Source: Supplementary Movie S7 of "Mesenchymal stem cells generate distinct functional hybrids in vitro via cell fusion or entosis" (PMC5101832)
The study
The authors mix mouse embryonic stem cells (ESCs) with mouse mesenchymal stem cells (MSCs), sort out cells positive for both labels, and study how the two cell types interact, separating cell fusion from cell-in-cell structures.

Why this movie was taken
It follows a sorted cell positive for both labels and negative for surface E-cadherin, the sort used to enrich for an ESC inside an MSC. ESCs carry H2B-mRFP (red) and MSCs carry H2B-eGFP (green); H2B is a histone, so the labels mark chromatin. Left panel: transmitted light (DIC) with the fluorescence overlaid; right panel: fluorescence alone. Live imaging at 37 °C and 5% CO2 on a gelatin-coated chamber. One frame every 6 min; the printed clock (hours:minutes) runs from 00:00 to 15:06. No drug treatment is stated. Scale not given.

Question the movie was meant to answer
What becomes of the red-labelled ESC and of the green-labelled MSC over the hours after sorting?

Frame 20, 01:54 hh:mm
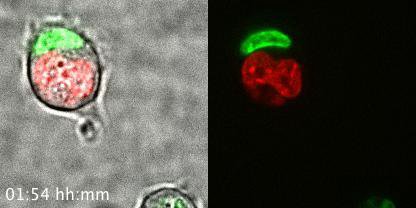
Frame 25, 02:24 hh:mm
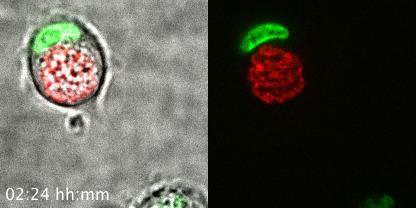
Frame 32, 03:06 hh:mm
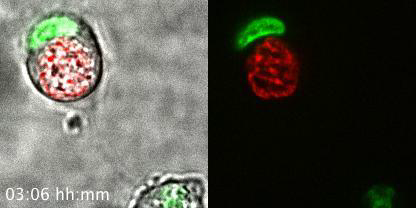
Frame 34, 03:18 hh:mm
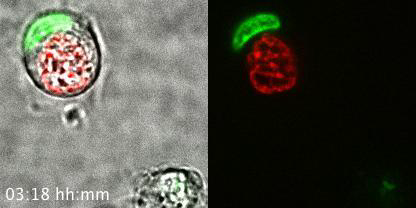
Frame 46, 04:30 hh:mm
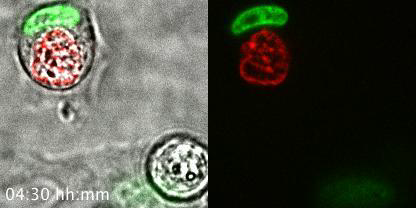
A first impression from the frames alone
Abrupt switch from restless folding to frozen, clumped chromatin held for hours. Frames: at 02:06 the ESC nucleus is smooth-textured and still indenting. By 02:24 H2B-mRFP is in coarse strands and the transmitted-light texture is coarse too; by about 02:36 nuclear folding has stopped, and the same strands can be recognised until at least 04:30. No metaphase plate or fragments appear. Known: ATP loss, hyperosmotic shift or acidification can compact chromatin, and ATP loss also stops actomyosin. Inference: one fast cell-wide event, such as energy collapse or a permeability change on closure of the vacuole, could cause both changes. The switch takes minutes but visible nuclear dissolution follows about ten hours later.

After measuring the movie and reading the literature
An engulfed stem cell's nucleus freezes before dissolving
In one film, the nucleus of a stem cell lying inside another cell stopped its restless reshaping within about half an hour while its chromatin drew into coarse strands that then held still for hours, long before the nucleus faded; this may be the moment of death, but no marker of death was filmed.

What cannot be tested comes first: these films carry no marker of viability, energy, acidity, calcium or mitosis, and the event is seen in one cell. The same measurement on four other ESC nuclei (two in S3, one each in S8 and S9) found no abrupt paired switch.

What is seen is clear. An embryonic stem cell (ESC) sits inside a mesenchymal stem cell (MSC). For two hours its nucleus dents, lobes and turns. Between 02:06 and 02:36 its labelled chromatin passes from smooth to coarse strands with dark gaps, the transmitted-light image over it turns granular, and it stops moving. Both textures leave baseline in the same 6-minute frame. Transmitted-light texture rises from 32 to 55 over the ESC nucleus and stays at 25 over the MSC nucleus. Chromatin images half an hour apart correlate at 0.36 before and 0.89 after. Nuclear area does not fall.

Several measurements limit this. The ESC's edge sharpened slightly, so a local focus shift may contribute; texture in a ring around the nucleus fell rather than rose, so a cell-wide change is not shown. The transmitted-light granules kept rearranging at first. Folding had already eased before the switch. An ESC in S8 has a transmitted-light jump near the time it leaves its host, without chromatin change. Decay is not silent for ten hours: the nucleus shrinks from about 07:00 and a bright edge appears by 08:00-09:00.

The best inference is that this ESC dies, or becomes committed to die, at the switch, by a necrosis-like route. Energy collapse is plausible, since ATP depletion compacts labelled chromatin within ten minutes and ischaemia gives voids and peripheral chromatin; calcium, acid, ionic change or light damage could look alike. Nothing shows a vacuole closing then. Mitotic arrest is a live rival: S3's lower ESC reaches nearly the same coarseness before collapsing into a compact mass, but without early granularity, and S7 never forms such a mass. A dying fused cell in S9 clumps slowly, so clumping does not need enclosure.

The paper labels S7 as cell death and, in what was read, says nothing of this step. Entosis studies already score death by arrest of movement and describe condensation before degradation. What remains new is the sharp, paired timing at constant nuclear area, and the long still interval, in one cell.

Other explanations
Percentages overlap where a trigger and an outcome can both be true.
1. Prophase or pre-mitotic arrest instead of death at the switch (about 15%). For: strands at frames 25-26 resemble early condensation; in S3 lower a similar coarsening, to 0.25-0.28 against 0.30-0.31 in S7 on the same metric, precedes sudden collapse into a compact mass. Against: DIC in S3 lower stays near 23-25 during coarsening (frames 85-99), with a jump only around the collapse; S7 forms no compact mass or plate. Test needed and not possible here: phospho-H3.
2. Light damage as the TRIGGER (about 30%, compatible with death). For: red had fallen to about 0.65 by frame 22; dying fused cell S9 clumps while bleaching more. Against: S3 upper and S8 ESCs lose comparable red without the jump. Doses are not given; no unexposed control exists.
3. Host-driven acidification (about 15% as cause). For: vacuole acidification precedes entotic death elsewhere. Against: mRFP stayed visible and the refractile edge appears only hours later. pH not measured.
4. Hyperosmotic or ionic shift (about 10%). Against: nuclear area did not drop. No reporter.
5. Local focus shift or roll of the ESC explaining most of the change (about 8%). For: ESC edge sharpness rose; in S8 DIC texture also jumps, about 27 to 40 near frames 33-38 around the time that ESC leaves its host, without an H2B jump, so a DIC jump alone is not specific. Against: H2B and DIC change together in S7 and immobility lasts hours.

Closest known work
Nearest: PMC7822940 (opened, passages): time-lapse of entotic inner-cell death every 10 min; internalization, acidification, death, degradation; death scored by broken membrane or cessation of movement. Same: an arrest before degradation. Left as new: the chromatin side of it, with paired onset in 6-min frames, in one cell.
PMC5624876 (opened, passages): five entosis stages, chromatin condensation at stage III with shrinkage and irregular nucleus; hourly time-lapse. Same: condensation before degradation. Differs: there with shrinkage; here at constant nuclear area.
PMC3694102 (opened, passages): ATP depletion compacts H2B-labelled chromatin within 10 min, reversible. Differs: free HeLa cells, drugs, no death.
PMC4635527 (opened, passages): 1 h oxygen/nutrient deprivation, chromatin voids, ATP loss. Differs: cardiomyocyte line, reversible.
PMC11393741 (not opened, abstract opening only): oncosis includes nuclear chromatin aggregation.
PMC5101832 (opened): the source.

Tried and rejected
Whole-field focus, gain and bleaching, tested with host nucleus, background DIC and edge sharpness: host does not sharpen, ESC edge does slightly, so only a local shift stays open. Rigid rotation as the source of earlier motion: correlations stay lower after rotation/translation search. Nuclear shrinkage as the cause of clumping: area constant. Same texture metric in S3, S8, S9: it detects S3 lower's pre-collapse coarsening and S9's gradual clumping, so it works, but finds no paired jump; S9 tracking includes host signal and saturation early, and S3 upper is lost after frame 101. Red-DIC pixel correlation is weak before and after (-0.07, -0.12), so DIC granules do not simply map on to H2B strands. Ring test for a cytoplasmic change came out opposite (59 -> 42) but is contaminated by cell edges. Claim of a cell-wide event dropped. Literature searches gave no direct match, which is weak evidence.

